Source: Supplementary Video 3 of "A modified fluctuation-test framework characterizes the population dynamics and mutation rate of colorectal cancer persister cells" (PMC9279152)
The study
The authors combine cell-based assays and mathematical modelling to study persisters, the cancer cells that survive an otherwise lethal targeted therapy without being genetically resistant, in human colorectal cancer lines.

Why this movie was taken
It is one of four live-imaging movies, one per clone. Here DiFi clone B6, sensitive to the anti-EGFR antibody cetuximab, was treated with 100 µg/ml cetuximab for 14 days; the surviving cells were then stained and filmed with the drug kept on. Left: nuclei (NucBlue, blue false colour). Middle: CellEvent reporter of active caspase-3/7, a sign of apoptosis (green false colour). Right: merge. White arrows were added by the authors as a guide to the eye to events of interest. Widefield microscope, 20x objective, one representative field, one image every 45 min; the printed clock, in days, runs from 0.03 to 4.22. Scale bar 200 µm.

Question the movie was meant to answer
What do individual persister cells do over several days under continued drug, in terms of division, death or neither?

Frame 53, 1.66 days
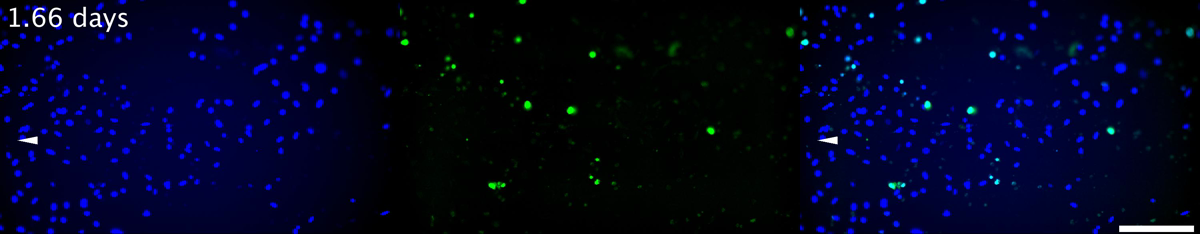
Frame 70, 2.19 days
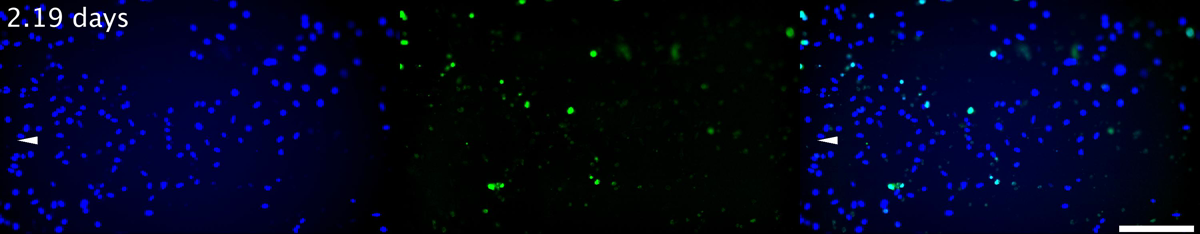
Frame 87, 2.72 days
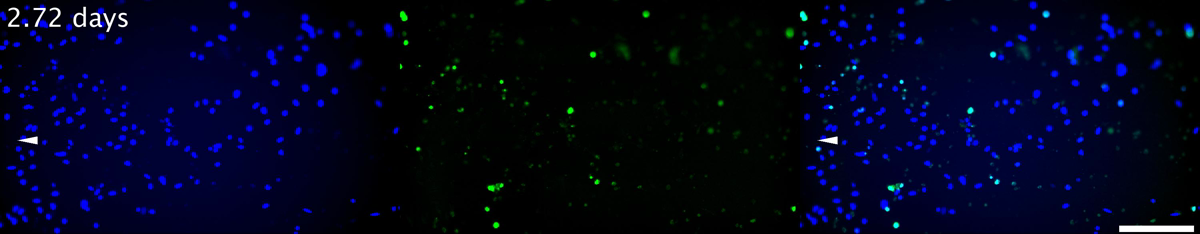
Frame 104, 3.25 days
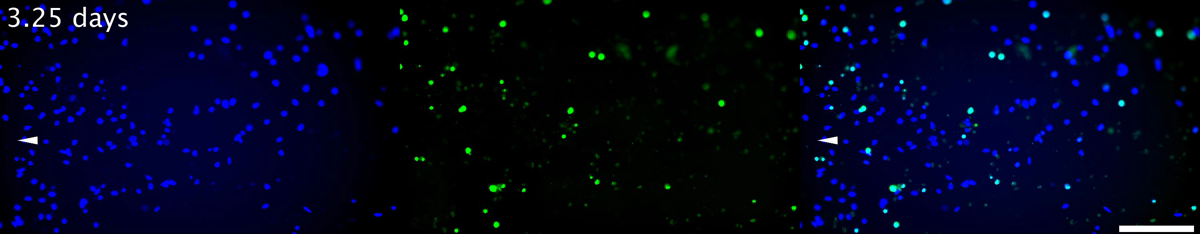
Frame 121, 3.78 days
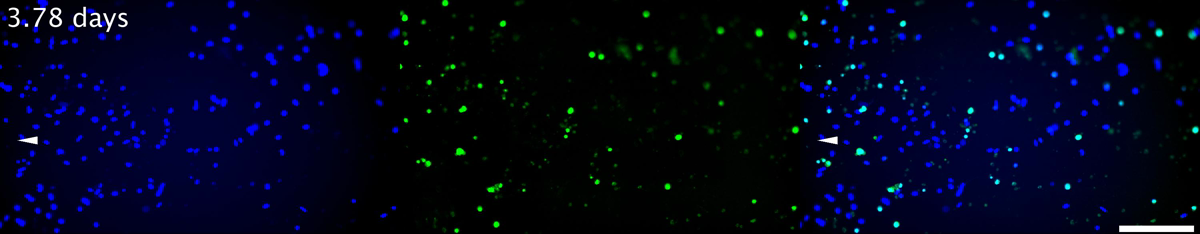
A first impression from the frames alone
A crescent of weak caspase-3/7 signal persists for most of a day before the body becomes solidly positive. Seen: a diffuse faint patch at 2.06 days resolves by 2.16 into a C-shaped signal around a dark centre. It keeps that form and almost the same place through 2.28, 2.53, 2.72 and 2.88 days, brightens at about 3.00, and is a solid, intense bean-shaped body at 3.12 that lasts to 4.22. Known: apoptotic chromatin can condense at the nuclear rim, but usually as a brief stage, and in cell-in-cell structures the outer nucleus is often pushed into a crescent. Inference: this could be a cell that has engulfed another (entosis or efferocytosis) with a low-caspase crescent nucleus that later dies, or a stalled, partial caspase state. Two overlapping bodies or a defocused ring could look alike. The earlier notes do not describe this shape.

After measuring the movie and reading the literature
Day-long faint caspase crescent before sudden full brightening
In one drug-surviving cancer cell, a faint C-shaped or two-lobed signal from a death-enzyme dye grew slowly for about 23 hours and then filled out within a single 45-minute frame; we saw this shape followed by filling only once, and slow growth alone did not reliably predict a jump in other cells.

What was not shown comes first. Nothing here proves that the slow signal is caspase activity, that the cell was committed to death during it, or what the final jump is; those need an inhibitor, a membrane dye and confocal sections. Slow growth of the signal also failed as a predictor: of 20 ramps of at least 18 hours among 171 long tracks in this film, 8 later jumped and 12 did not.

What was seen, in one object. A nucleus became notched, and a very faint CellEvent signal followed its outline from about 1.8 days. At 2.06-2.12 days the nucleus changed shape abruptly and the green became concave. The concave body, 17-19 um long, moved less than a pixel; its concavity was deep for an unbroken 25 frames, about 19 hours. Its integrated signal rose almost linearly, about eightfold over 23 hours, so it was not a stalled weak state. Between 3.06 and 3.09 days it at least doubled and filled the hollow in one frame. Control objects, sharpness and mean intensity were stable then.

What the shape means. A profile shows two green maxima 11 um apart with a shallow dip, so a bent nucleus and two touching lobes cannot be told apart. The nuclear channel is saturated and colour-subsampled. Blue in the hollow later rose close to that of the crescent, which could be blur or a second body. No cell was seen entering. Engulfment is therefore neither supported nor excluded.

How common. Crescent then filling was found once, and in none of three other movies. Of 14 jumps with at least 12 hours of earlier signal, 10 had a monotone ramp; after viewing them all, 8 of 10 uncrowded ones did. This set excludes cells that jump from near nothing, of which there are several. Video 1 gave 1 of 3; the WiDr films had one testable event. Nuclear condensation before the ramp was not general.

Explanation. I favour a single dying nucleus, or its own pieces, gathering cleaved dye before an abrupt late change.

In print. Extended Data Fig. 3 and Rebuttal Figure 2 show deaths that brighten over a few panels, and text searches returned no such time course. Sublethal caspase activity in persisters is published (PMC12717002). What remains is one time-resolved case.

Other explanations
1) Two adjacent apoptotic lobes or fragments rather than a true crescent: two green maxima 11 um apart; about 40%, overlapping the preferred account. 2) Cell-in-cell or engulfed corpse: about 15%. Against: no second body seen entering; early pocket matched a nuclear notch with low blue (95-127). For or neutral: from frame 67 the pocket moved about 1-2 px and its blue rose to 205-220, but saturation, blur and the adjacent nucleus make this uninformative. 3) Fragment lying over a nucleus that itself dies at frame 99: about 15%; the centroid shifts about 0.7 px toward the pocket at the step in favour, shape change of the nucleus at onset against. 4) Stalled caspase state: contradicted by the steady rise. 5) Focus, gain or splice artefact at the step: excluded by controls. 6) Nonspecific dye hydrolysis or uptake: not excluded; not universal, since the median nucleus had a mean green of 6 and 12% had a peak above 50 at frame 75, but 12 of 20 ramps without a step fit it or slow debris staining. 7) Membrane failure as the step: not excluded, untestable here.

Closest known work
Nearest opened: PMC12717002 (passages), A375 and PC9 persisters with chronic sublethal caspase 3/7 activity, sorted by flow cytometry into basal, medium and lethal. Same: low caspase activity in targeted-therapy persisters. Left as new: one time-resolved cetuximab persister with a long concave signal before a step. PMC4352766 (passages opened): minority MOMP gives limited caspase activity in surviving HeLa/U2OS cells; differs in drug and survival. PMC4683324 (opened): CellEvent at 20x counted over time; DNA-bound dye stays on dead cells; no individual ramps or crescents in the part read. Abstracts only: PMC2713420 (caspase-dependent nuclear events), PMC10907354 and PMC7563411 (crescent outer nucleus in entosis; resemblance in shape only), PMC7493894 (XIAP/apoptosome timer in colorectal cancer; untested here).

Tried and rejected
Against my reading: 12 of 20 long ramps in the main movie did not step by the criterion, some of them starting at the first frames, some rising gradually to high signal, some cut short by the film end; Video 1 gave 1 of 4 and Video 2 0 of 1. The 14 pre-tracked steps require earlier visible signal, so they omit cells that jump from near nothing, of which there are several, e.g. (103,24), (320,31), (35,27). On viewing all 14 I set aside four: (274,54) drifting blur, (54,55) cluster, (66,150) merging fragment, (253,131) diffuse with step only in the last frame; of the 10 left, 8 meet the ramp criterion, (81,86) and (96,224) do not, and (23,21) was already saturated before its step. That visual choice was mine and not blinded. Condensation before ramp is not general: blue area nearly constant at onset in (254,74) and (321,103), rising in (358,33), and (239,47) not segmentable. Failed: using blue to find a second DNA body; watershed split of the touching nucleus, which drifted and crashed; automatic census of a check, confused by moving debris. Concavity is not specific: 11 of 182 main objects had at least 16 concave frames, including the target. Rejected: artefact at the step, stalled signal.

